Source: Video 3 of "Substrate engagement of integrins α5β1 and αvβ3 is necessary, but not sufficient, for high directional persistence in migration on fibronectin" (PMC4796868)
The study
The authors plate fibroblasts on surfaces coated with one of two extracellular matrix proteins, fibronectin (FN) or vitronectin (VN), and compare how the cells adhere and migrate, with a focus on the integrins α5β1 and αvβ3. No soluble or surface gradient is applied.

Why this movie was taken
Antibodies tried against β3 or αv did not work for immunofluorescence in these cells, so a tagged β3 subunit was used instead. REF52 rat embryonic fibroblasts were transiently transfected with integrin β3-YFP and filmed live by TIRF microscopy, which shows fluorescence close to the glass. The display appears to be inverted, so darker means more β3-YFP signal. Left: cell on FN (10 µg/ml). Right: cell on VN (10 µg/ml). The large lower panels are the wider view; the upper panels appear to be zoomed-in regions (the legend says zooms are on the left, but the frames show them on top). The clock is in hour:min, 00:00 to 01:00, over 13 frames, so about 5 min apart if evenly spaced. 00:00 is about 1.5 h after seeding. Scale bars 10 µm.

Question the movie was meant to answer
How is integrin β3 distributed at the cell-glass surface on each coating, and how does this change over time?

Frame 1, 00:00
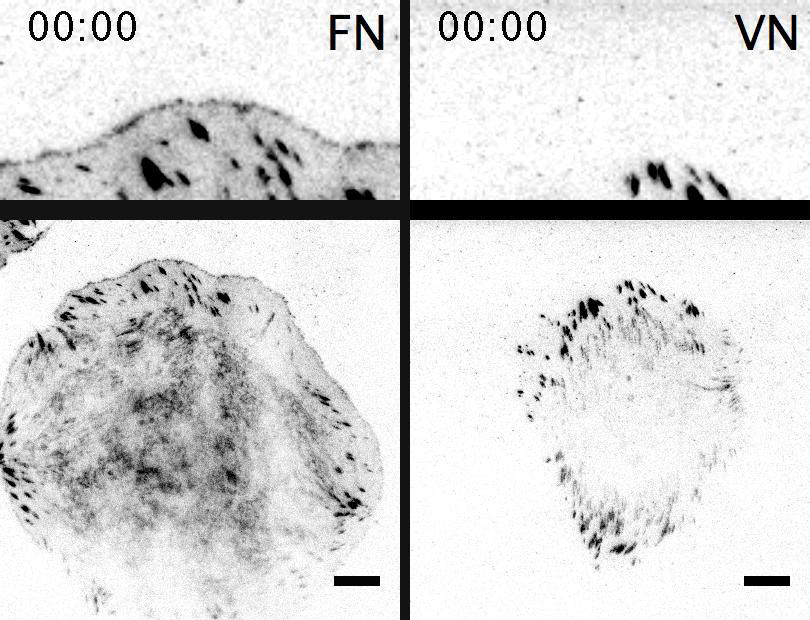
Each fibroblast grips its coating through integrins, αβ receptors that bind matrix outside the cell and, through talin and other adaptors, actin inside. Bound integrins cluster into adhesions that resist actomyosin pull and let actin polymerization push the edge outward. In fibroblasts β3 pairs with αv, and αvβ3 can bind both coatings. α5β1 binds FN but not VN, so the VN cell should rely mainly on αv integrins, while the FN cell can use both classes. With no imposed gradient, any polarity must come from the cell itself. β3-YFP in TIRF reports β3 at or near the basal membrane, but not whether it is active or ligand-bound.

About 1.5 h after seeding, both cells are spread and already hold β3 in elongated plaques, probably focal adhesions under tension. On FN, the plaques sit mostly behind a smooth, broad edge that carries its own thin β3 line. Diffuse β3 fills the lamella, and mottled signal lies beneath the cell body, perhaps unclustered membrane receptor or vesicles. On VN, β3 is concentrated in a peripheral belt of plaques, with finer radial streaks inside it and little signal centrally; no β3-lined edge is visible beyond them. Expression may differ between transfected cells, so distribution is safer to compare than intensity. One frame cannot show which edges are advancing.

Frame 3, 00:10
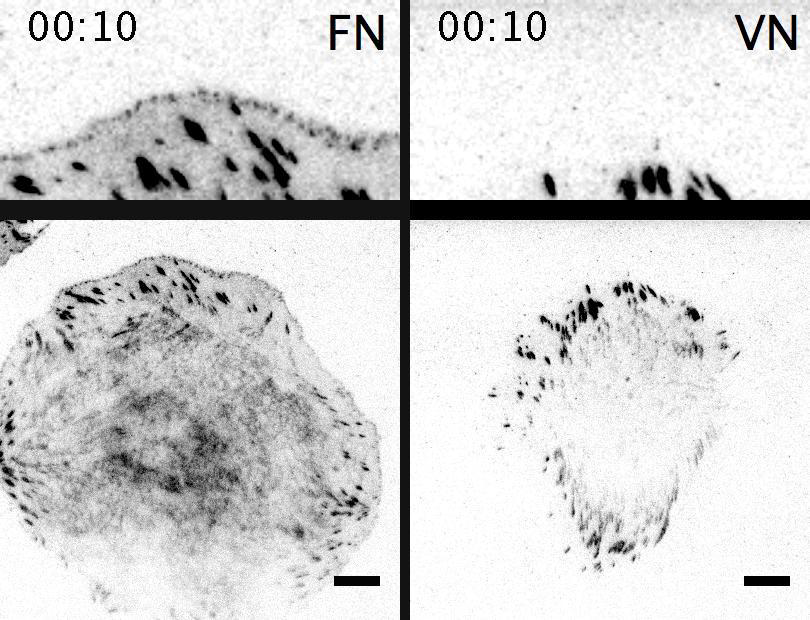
Both fibroblasts extend by adding new β3 adhesions ahead of older ones, but in different patterns. On FN, the broad front creeps forward slightly while its large plaques hold position. Plaques behind it enlarge, and a small one appears close to the edge, suggesting that tension is recruiting more integrin. The β3 line at the front breaks into fine beads, possibly nascent clusters, though TIRF cannot show whether they are ligand-bound. The mottled β3 beneath the body rearranges within minutes while the plaques stay put, fitting mobile membrane or vesicular receptor, or ventral membrane shifting in height.

On VN, a plaque emerges faintly at the front and becomes strong within about five minutes, and separate plaques appear outside the older belt on both flanks. The opposite end also lays small plaques outside its old ones at one corner while its other side draws in, so adhesion assembly is not confined to one end. Older front plaques creep inward by about half a micrometre, probably under actomyosin pull. Fine streaks on one side and inside the belt fade, probably through adhesion turnover.

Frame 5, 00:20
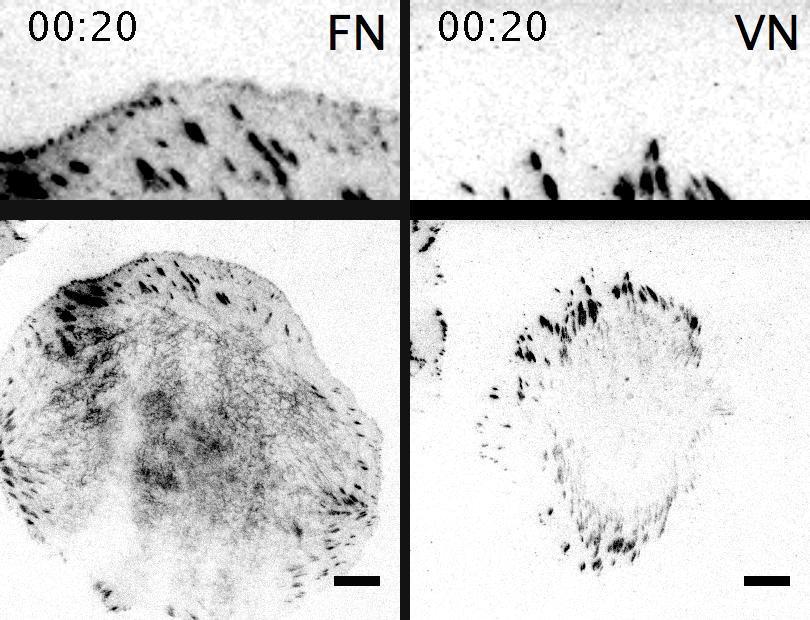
Both fibroblasts continue to extend by laying new β3 clusters ahead of older plaques. On FN, protrusion fills the concave parts of the front, making it rounder. Where the right shoulder advances most, the edge line thins and small β3 spots lie behind it, near the former margin. This supports matrix-anchored nascent adhesions, though only some may mature; the slower left edge carries coarser beads. The sharp β3 rise at that left shoulder is probably uneven TIRF illumination rather than recruitment: even the cell-free background beside it brightens, while a band across the body loses about two-thirds of its signal. Beneath the body, β3 now resolves into a mesh, perhaps ER holding newly made receptor, rather than only the vesicles or plasma membrane suggested earlier.

On VN, front plaques strengthen from faint spots within about five minutes, and another faint cluster forms beyond them. Outlying right-flank plaques disappear while left-flank spots persist or appear, suggesting locally biased turnover. This bias was already growing when a neighbouring cell came into view beside the left flank between 00:15 and 00:20, carrying strong plaques of its own. At the opposite end, the young corner plaques strengthen too, so the cell lengthens both ways rather than translocating.

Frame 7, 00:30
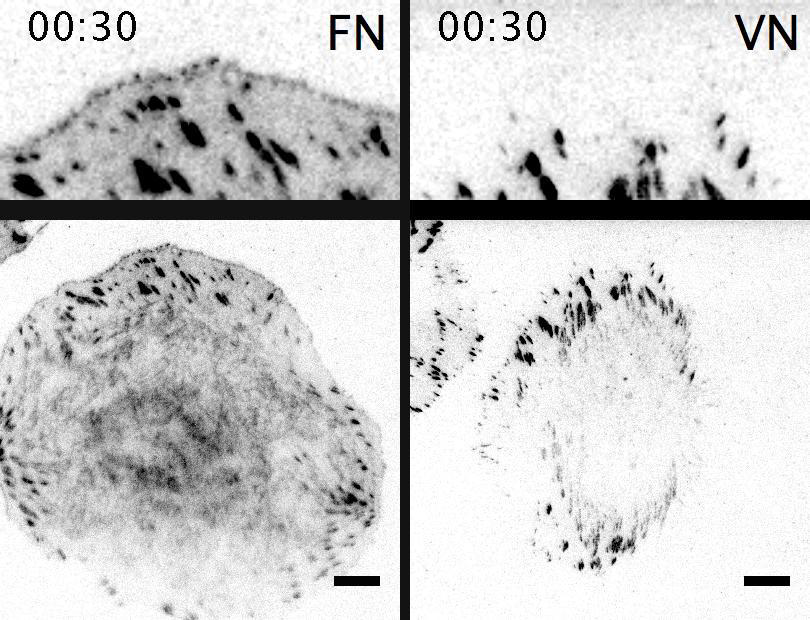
On FN, the front turns early contacts into anchored adhesions as it moves past them. Coarse β3 beads that sat at the left part of the margin now lie about 3 µm behind it, some enlarged into a short row of plaques. Others stay small or vanish, so only some recruit enough integrin, probably under actomyosin pull, to mature. The advanced edge again carries a fine β3 line, while older plaques barely move. At the opposite margin, small adhesions and one side of the edge draw inward by a micrometre or two, so the cell is also pulling in behind. The left-shoulder surge was gone within five minutes, along with the dim band, as expected of uneven illumination. The mesh beneath the body blurs, so its identity stays uncertain.

On VN, β3 clusters appear beyond the right front within five minutes and then strengthen, as the faint left-front cluster did. Behind the new clusters, several belt plaques weaken or fragment, consistent with turnover and load passing to newer contacts. The neighbouring cell lays plaques up to 8 µm closer, while the facing flank's outermost spots fade to thin streaks; a causal link is unproven. Rear plaques still hold, though they slide toward the cell centre by about half a micrometre, suggesting that they are under tension.

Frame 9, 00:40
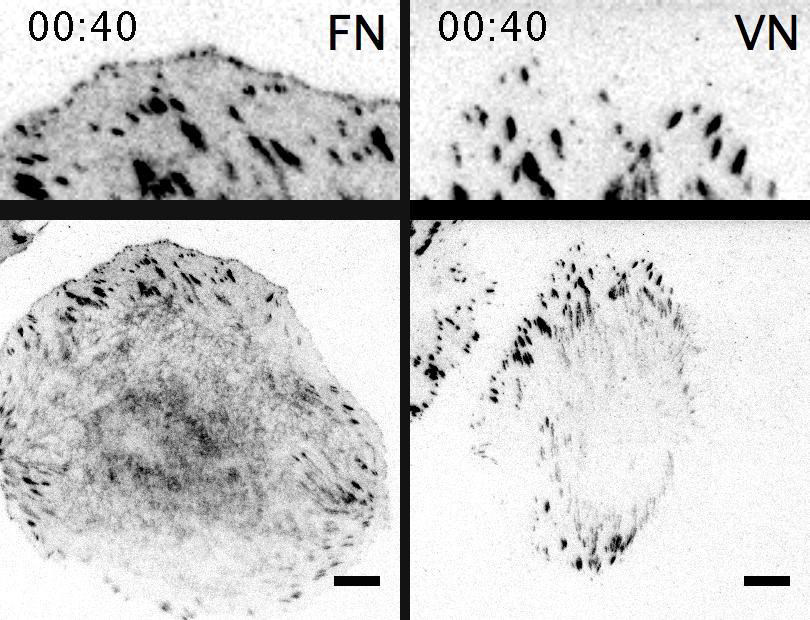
On VN, the fibroblast speeds up its extension and divides its front into two lobes, probably because actin-driven protrusion is locally uneven. In the left lobe, β3 clusters appear beyond the belt within five minutes and strengthen, and another set follows, moving the outermost contact about 5 µm forward. The right lobe adds fewer, but its plaques grow. Sparse, small clusters mark the slower sector between them. Older front plaques shift inward by only a few tenths of a micrometre while streaks behind them thin, so the front gains ground mainly by assembly ahead and turnover behind. The main rear plaques keep their β3 but slide toward the cell centre, by up to 0.5 µm in ten minutes. The right flank loses β3, so polarity is sharpening without clear rear release. Plaques on the flank facing the neighbour strengthen, weakening the idea that proximity causes adhesion loss.

On FN, the edge advances only about 1 µm. Coarser β3 beads line it, and a short row of clusters forms just behind its right part, repeating the stepwise maturation seen on the left. The large plaques remain anchored.

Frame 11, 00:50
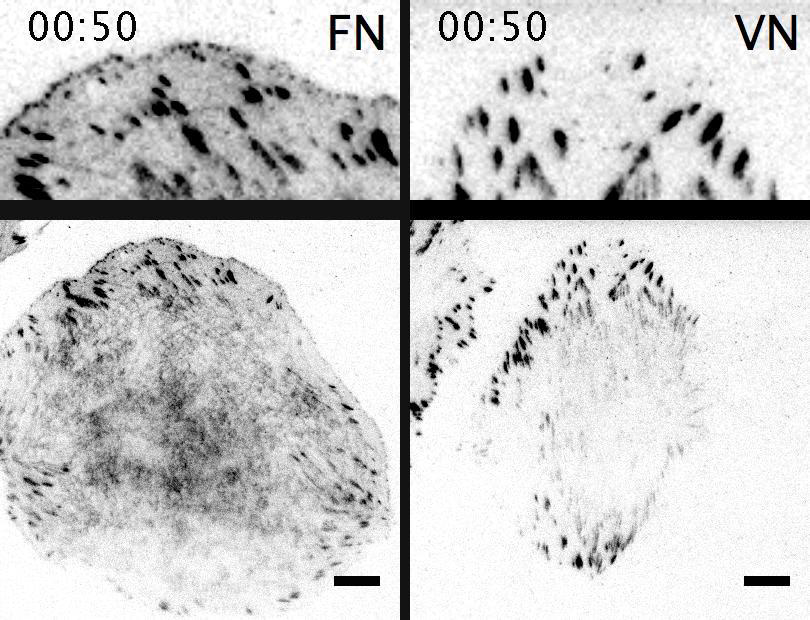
The FN fibroblast now strips β3 from old adhesions while building newer ones nearer its edge. A large plaque complex at the back of the front region holds at first, begins to break up by 00:45, and is reduced to faint streaks by 00:50; nearby long plaques also thin and fragment. The short row behind the right part of the edge grows into solid plaques over the same period. This local contrast argues against a general loss of TIRF signal and fits β3 leaving aging contacts, perhaps by integrin unbinding or endocytosis. The beaded edge gains only about 1 µm, mainly on the left, where a round patch almost without β3 opens just behind it, perhaps membrane lifting off the glass.

On VN, protrusion catches up in the slow sector between the lobes, so the split was at least partly temporary. A faint β3 cluster there becomes strong within five minutes, while a nearby spot disappears, showing that not every nascent contact stabilizes. Front plaques enlarge as an older left-lobe plaque frays into streaks. At the rear, the largest original plaque begins to fragment from 00:45, while plaques on the side nearer the neighbour persist and keep sliding inward. In other cells, locally raised contractility makes adhesions slide and then disassemble (PMC11217342), a possible but untested explanation here.

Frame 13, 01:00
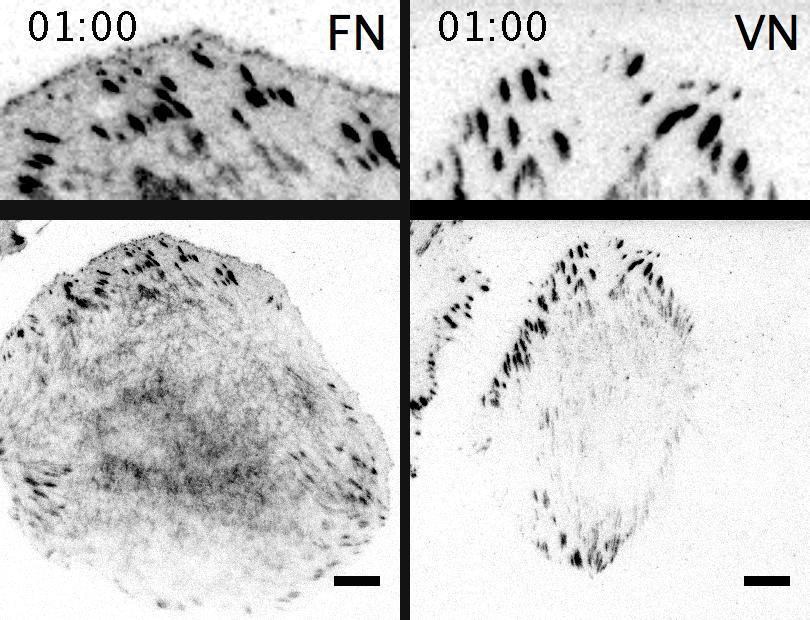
On FN, the fibroblast renews its front by maturing young contacts while the old complex behind them comes apart. Small clusters near the apex and left part of the edge grow into solid plaques, whereas the large central plaque shrinks at 00:55 and leaves only an irregular remnant; long plaques beside it fade too. A notch in the left margin sharpens, then fills by 01:00. REF52 edges on FN can protrude and retract within about a minute (PMC4167701), so frames five minutes apart catch only the net result. The opposite margin stays drawn in, its small plaques still sliding inward. The body mesh sharpens briefly, consistent with ER, but focus changes limit that reading.

On VN, faint β3 spots ahead of the right lobe strengthen, the plaque between the lobes enlarges, and two neighbouring plaques join into one. The inner fan of streaks loses about half its β3. The rear becomes lopsided: its right half loses half its remaining β3, while the side nearer the neighbour keeps strong plaques that slide inward. The rear tip has not moved forward, so this is partial disassembly rather than release. The neighbour pulls its facing edge back by 4–5 µm, yet the row of plaques facing it remains. No β3-lined edge appears.

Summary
Fibroblasts extend by linking matrix-bound integrins to actin. New clusters form near a protruding edge, some mature, probably under actomyosin pull, and older ones lose integrin. Both cells start at 00:00 with β3-YFP in established plaques. On FN, the front advances about 5–6 µm in an hour. Coarse edge beads at 00:20 lie behind the margin by 00:30, some as enlarged plaques, and more young contacts mature from 00:40 to 01:00. One older large plaque complex breaks up from 00:45, and the central plaque shrinks by 00:55–01:00. The opposite margin draws in by several micrometres locally, so the FN cell begins a slight shift forward while still spreading sideways. On VN, the outermost front contacts move about 8–9 µm. Faint clusters strengthen within about five minutes, the front splits into two lobes near 00:40, and the slower sector partly catches up by 00:50. The rear end adds its own outer plaques by 00:20; its plaques then slide inward by up to 2–3 µm, and those on one side break up from 00:45. Its tip does not move forward, so the VN cell elongates and becomes asymmetric without translocating as a whole.

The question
The movie answers this partly. On FN, β3 occupies plaques, a thin or beaded line at the protruding edge, diffuse membrane in the lamella and a changing pool beneath the body that looks mesh-like at 00:20. On VN, β3 in the main cell is mostly in peripheral plaques and radial streaks, with little central signal and no visible edge line (00:00, 00:30, 01:00). On both coatings, β3 clusters are renewed toward the front while older ones fade (FN 00:30–01:00; VN 00:20–00:50), but on VN new plaques also form at the flanks and rear in the first 20 minutes. In the paper's companion movie, α5-GFP clusters on FN but not on VN, so FN plaques may hold both integrins. One main cell per coating, transient overexpression and unknown expression levels prevent generalization. The movie cannot show integrin activation, the α partner or the role of α5β1.

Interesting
1. The FN cell keeps β3 along its edge throughout, whereas the main VN cell shows none. FN may favour a β3 pool at the lamellipodial tip, but the neighbouring VN cell has diffuse lamellar β3 and, at 00:25, a short dense stretch along its edge, so expression or membrane height could explain the difference. The observation is firm for these two main cells, the cause uncertain. Image many expression-matched cells with a membrane marker and a ligand-binding-deficient β3.

2. FN plaques lose β3 from 00:45 while younger neighbours gain it. The adhesion itself could persist by exchanging αvβ3 for α5β1. The β3 loss is clear, the exchange speculative. Co-image β3 with α5 and paxillin or talin, and test α5 depletion.

3. The VN cell's adhesions shift sideways. β3 on the flank later facing a neighbour more than doubles by 00:15, before the neighbour is visible at the glass, and reaches about four times its initial level by 00:40; the opposite flank loses most of its β3 after 00:10. This order favours polarity that began independently, though the neighbour or its secreted matrix might reinforce it, or might have acted from outside the field. The row also persists when the neighbour's edge withdraws by 01:00. Compare isolated and paired cells, and stain deposited FN.

